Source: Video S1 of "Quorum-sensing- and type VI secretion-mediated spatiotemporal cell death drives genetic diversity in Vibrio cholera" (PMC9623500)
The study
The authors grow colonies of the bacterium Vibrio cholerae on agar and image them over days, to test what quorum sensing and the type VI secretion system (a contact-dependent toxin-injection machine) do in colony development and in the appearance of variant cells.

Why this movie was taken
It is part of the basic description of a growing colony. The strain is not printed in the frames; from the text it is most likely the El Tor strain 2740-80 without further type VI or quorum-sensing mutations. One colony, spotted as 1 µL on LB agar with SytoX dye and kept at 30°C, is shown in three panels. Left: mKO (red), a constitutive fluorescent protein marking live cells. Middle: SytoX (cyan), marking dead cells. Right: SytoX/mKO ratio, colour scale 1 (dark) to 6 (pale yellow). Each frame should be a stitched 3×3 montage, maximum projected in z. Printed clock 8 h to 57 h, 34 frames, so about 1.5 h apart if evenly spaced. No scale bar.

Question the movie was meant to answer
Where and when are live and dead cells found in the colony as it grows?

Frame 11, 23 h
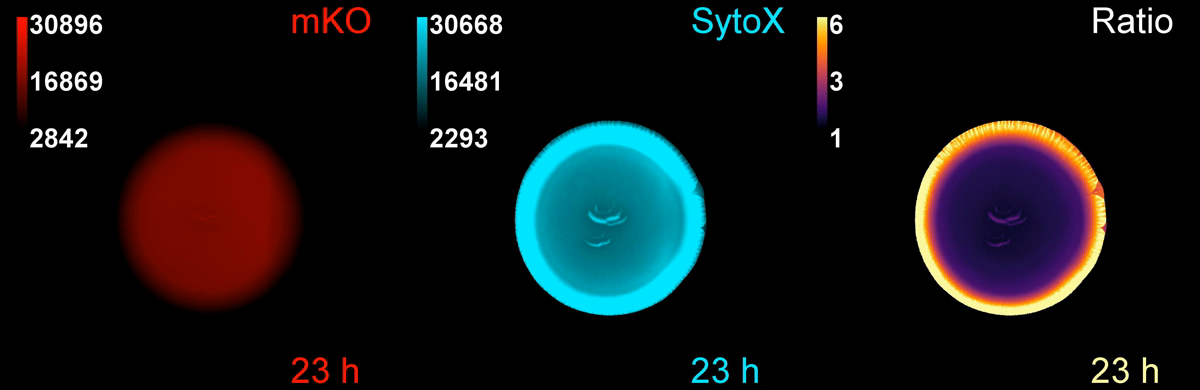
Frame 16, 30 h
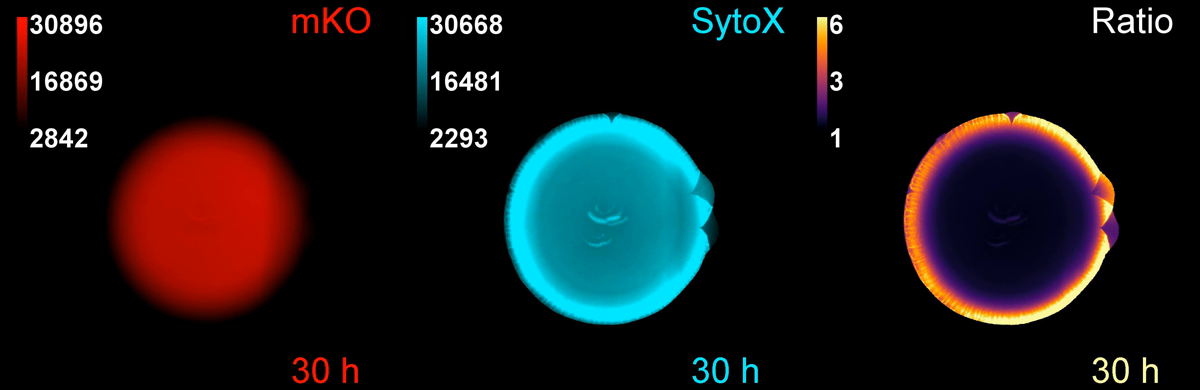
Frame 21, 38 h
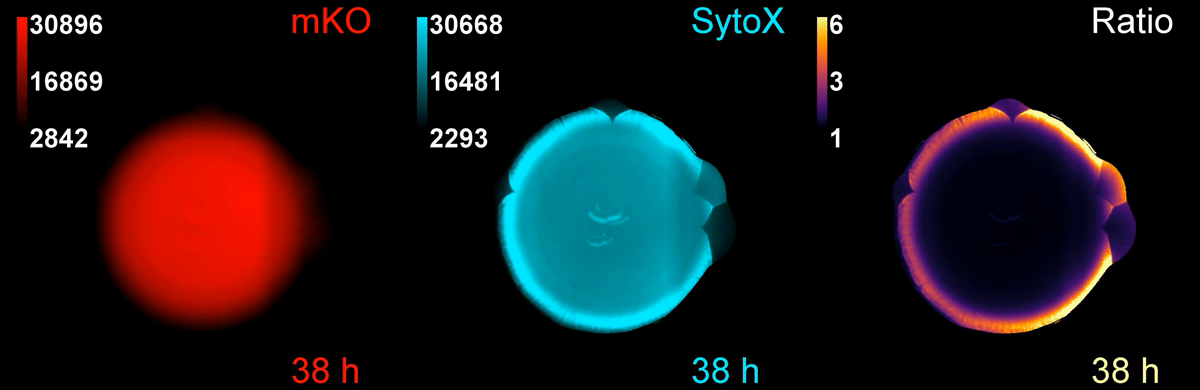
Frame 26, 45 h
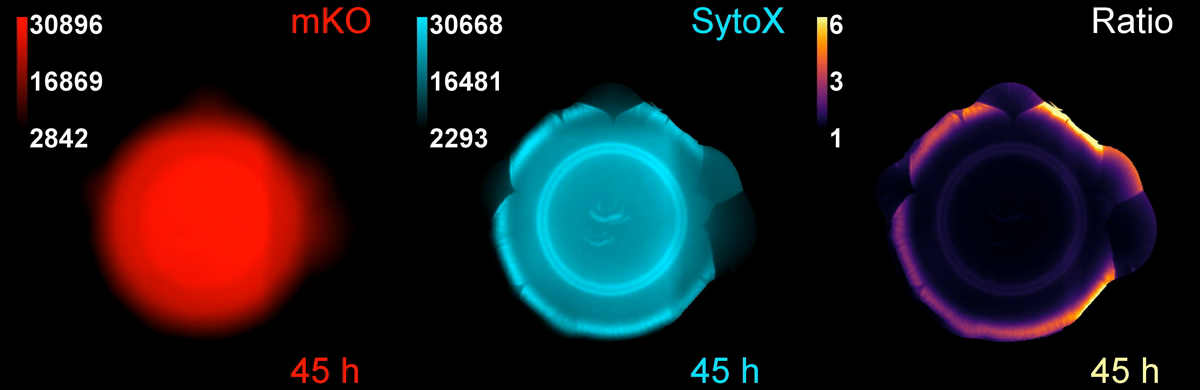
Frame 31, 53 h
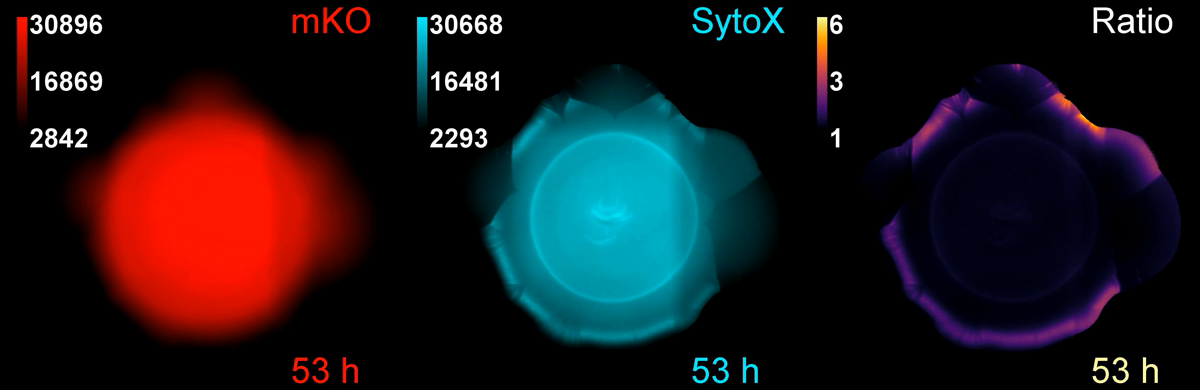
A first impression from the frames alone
Neighbouring variant sectors hold different death signals, suggesting graded rather than all-or-none escape. The frames show two SytoX-poor sectors opening close together from about 20-23 h, one with a clearly higher ratio than the other. They meet at about 33-35 h with a sharp border and stay distinct for more than a day, converging only late. Inference: they probably have independent founders with different mutations, one of them a partial reducer of killing or lysis. Other work ties sector variants in 2740-80 to quorum-sensing mutations, but an intermediate class could come from a weaker allele or another locus. A thinner live layer in one sector could also raise its ratio.

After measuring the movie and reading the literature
Two neighbouring colony sectors, different dead-cell levels
In one cholera-bacterium colony, two mutant-looking outgrowths that arose side by side kept different amounts of dead-cell stain at their edges for a day after touching, and the one with more stain also spread at a speed between the parent colony and its neighbour; why they differ was not tested.

First, what could not be tested: no clone was sequenced, re-spotted or measured for thickness here, and there is one movie of one colony. Of its four large sectors, one is intermediate. Cause and mechanism are therefore inference.

Colonies of Vibrio cholerae 2740-80 kill many of their own cells along the rim, and variant sectors break out there. The paper calls sector cells largely living. Three of four large sectors here fit that well; the upper right one (A) fits less well. A appears at about 20 h and its dark neighbour (B) at 21-24 h. A wedge of dying parent separates them until about 33 h.

Near the edge the contrast is clear. At equal depth the dead/live ratio is 4.1 in A and 1.6 in B at 36 h, and 2.1 and 1.1 at 57 h. At equal live-cell signal, A holds 3.0 to 3.5 times B's dead-cell signal from 36 to 57 h. A is older than B and on the same side of the visible tile step, so age and stitching do not explain it.

Several measurements cut the other way. Across the border at one radius the contrast fades inwards almost to nothing (SytoX 109 against 103 at 57 h). A is thinner than B at the same radius in the outermost arcs, which inflates that gap. Late on, A is no lower than the lower-right parental rim (2.52 against 2.24 at 54 h, equal depth). A is between parent and B only until about 50 h.

A is also intermediate in spread: +69 px, against +87 for B and +40 to +42 for parent. The likeliest reading is two clones with different effects on rim death. The paper found different mutations in sectors, two of nine outside luxO and hapR, and says variants span a range of attack and defence. A weak quorum-sensing allele is a less ready answer than first proposed: luxO A97E and every re-made hapR sector allele nearly abolish rim death. A mixed patch, or a variant that spreads for other reasons, remains possible; effector-free colonies still sector.

The paper pictures this contrast in Figure 3 and the graphical abstract, where B stands for 'no killing', and Figure 4 omits sectors. What is left as new is a measured difference in one pair of sectors: a new case of a known kind.

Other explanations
1) Thinner live layer in A: ~8% as the whole cause. For: A's mKO is lower than B's at the same radius in the outermost arcs, so it inflates that gap. Against: at equal mKO A still has 3.0-3.5x more SytoX. True thickness was not measurable.
2) Sector age or position: ~2%. A is older yet higher; the top sector, younger, is low within a few frames.
3) Tile step or shading: ~2% for A v B, both on the same side of the vertical step, with an oblique border. It can bias A v bottom or left parent and A v top/left sectors, so the 1-of-4 count rests partly on comparison across tiles.
4) Mixed patch, or variant over or under dying parent: ~15%. A maximum projection cannot exclude it. Against: flat SytoX around A's arc and a sharp edge.
5) A expands for another reason (matrix, motility, yield), or differs in dye uptake or dead-cell persistence, with parent-like death: ~20%. For: A equals or exceeds some parental rim late while expanding faster; colonies lacking T6SS effectors still sector.
6) Same mutation in both, differing by chance: <5%; untested without genotype.

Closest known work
NEAREST, PMC9623500 (source; opened): same colony; sectors hold variants of different genotype with a range of attack and defence. New here: a measurement that 1 of 4 large sectors keeps ~3x more edge SytoX than its neighbour and expands at an intermediate speed.
PMC11573629 (opened, passages): same assay; luxO A97E, delta-hapR and each hapR sector allele in pure colonies nearly abolish rim death (~10-fold). No intermediate variant in the passages read; its SI was not seen.
Titles and openings only, so leads, not tests: PMC4619000 (T6SS-sensitive domains can expand under attack), PMC5303878 (T6SS killing separates clones into patches), PMC12960945 (clonal interference in expansions), PMC10958774 (sectors on expanding fronts).

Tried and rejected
Thickness as the whole cause: rejected by equal-mKO comparison, but accepted as part of the same-radius gap.
Age and tile step for A v B: rejected.
My own first claims, withdrawn: that A and B do not converge (they do in the interior); that A gains 'most' of B's speed-up and that death and expansion are not tightly linked (clean windows give ~62%, intermediate in both).
Rim census: further small notches at upper and lower left are too uncertain to class; it also misses A in some frames, since A is a plateau.
First colour-bar inversion left gaps; redone. Border tracker jumps to the colony edge at some largest radii; dropped. Top and left sectors' late extents not used (mask edge).

